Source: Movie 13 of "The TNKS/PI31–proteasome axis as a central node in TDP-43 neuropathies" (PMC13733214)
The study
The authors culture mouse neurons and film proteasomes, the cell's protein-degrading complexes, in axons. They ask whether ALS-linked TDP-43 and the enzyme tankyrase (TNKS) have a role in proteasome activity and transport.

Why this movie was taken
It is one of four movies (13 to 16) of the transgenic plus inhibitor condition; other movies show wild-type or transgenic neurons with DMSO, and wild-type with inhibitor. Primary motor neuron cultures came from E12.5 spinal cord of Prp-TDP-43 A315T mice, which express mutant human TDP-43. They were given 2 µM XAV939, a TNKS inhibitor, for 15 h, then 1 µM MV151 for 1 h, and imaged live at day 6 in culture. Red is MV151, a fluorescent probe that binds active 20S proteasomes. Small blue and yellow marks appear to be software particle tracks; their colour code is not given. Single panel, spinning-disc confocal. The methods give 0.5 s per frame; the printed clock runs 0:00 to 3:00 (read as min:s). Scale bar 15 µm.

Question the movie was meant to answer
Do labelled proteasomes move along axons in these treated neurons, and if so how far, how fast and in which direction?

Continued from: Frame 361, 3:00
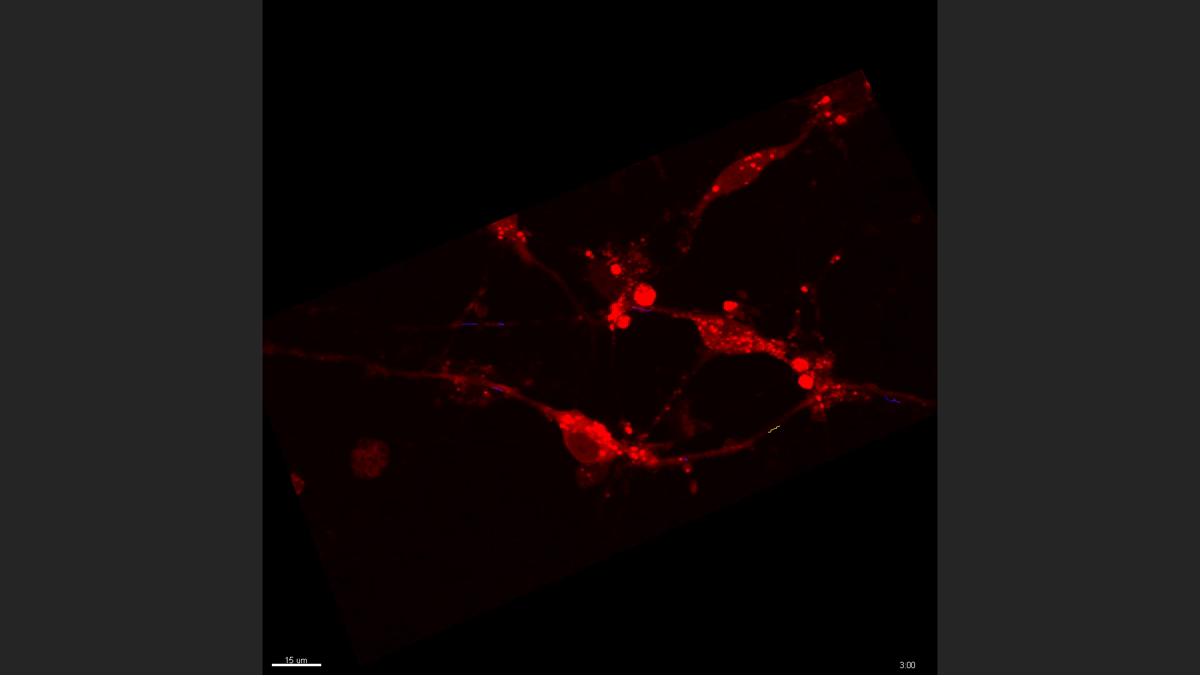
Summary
Motor neurons need protein degradation far from the soma. In other work, motors move proteasomes along microtubules, and PI31, a tankyrase substrate, can link them to dynein [adaptor role: PMC12148024]. Here MV151 marks 20S cores that were active at labelling, but blocks the sites it binds, so the movie reports location and movement, not ongoing degradation. Labelled carriers move throughout the three minutes, well after the software markers end at about 0:18. Runs of several micrometres recur on the thin upper neurite, the processes meeting at the junction beside the two large spheres, and the process below the spindle-shaped soma. Movement is stop-and-go: one carrier waits about 30 seconds and another well over a minute before continuing in the same direction. Beads between the lowest and central neurons hold their arrangement throughout, consistent with docking or slow compartments. Soma granules rearrange. Thin neurites dim, probably from bleaching or focus, which hides small carriers. Cell outlines and main neurites stay intact.

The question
Largely answered for this field. Labelled particles move along neurites: at least a dozen runs of about 3–7 µm can be followed, some joined across pauses into paths beyond 10 µm. Run speeds are roughly 0.2–0.9 µm/s, with slower creeping in between. On the thin upper neurite all clear runs go one way, away from the sphere junction; at the junction beside the two spheres carriers arrive and others leave; near the lowest soma one approaches and another moves away. Axon identity and polarity are unmarked, so anterograde and retrograde cannot be assigned. The mobile fraction remains unsettled because faint carriers are lost. This movie alone cannot show whether XAV939 changed transport; that needs matched DMSO and wild-type recordings with many axons.

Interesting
First, the thin upper neurite carries carriers in one direction only, whereas the process beyond the two spheres carries them both ways. The thin one could be an axon with uniform microtubule polarity served by one motor, and the other a dendrite or a bundle of neurites. The directions are fairly certain; the cause is a guess. Axon and dendrite markers with a microtubule plus-end reporter would test it.

Second, the beads between the lowest and central neurons persist for minutes while carriers move nearby. They could be local degradation sites, docked organelles or varicosities. Their persistence is fairly certain; their identity is not. Photobleaching recovery of a tagged 20S subunit would reveal exchange, and synaptic and organelle markers would identify the sites.

Third, in the lowest neuron, bright granules surround a dimmer, probably nuclear area, although neuronal nuclei usually contain abundant proteasomes. Probe may accumulate in lysosomes, or nuclear cores may be less active or less labelled. Confidence is low without a nuclear stain. A DNA dye, 20S immunostaining and competition with a proteasome inhibitor before MV151 would separate these.

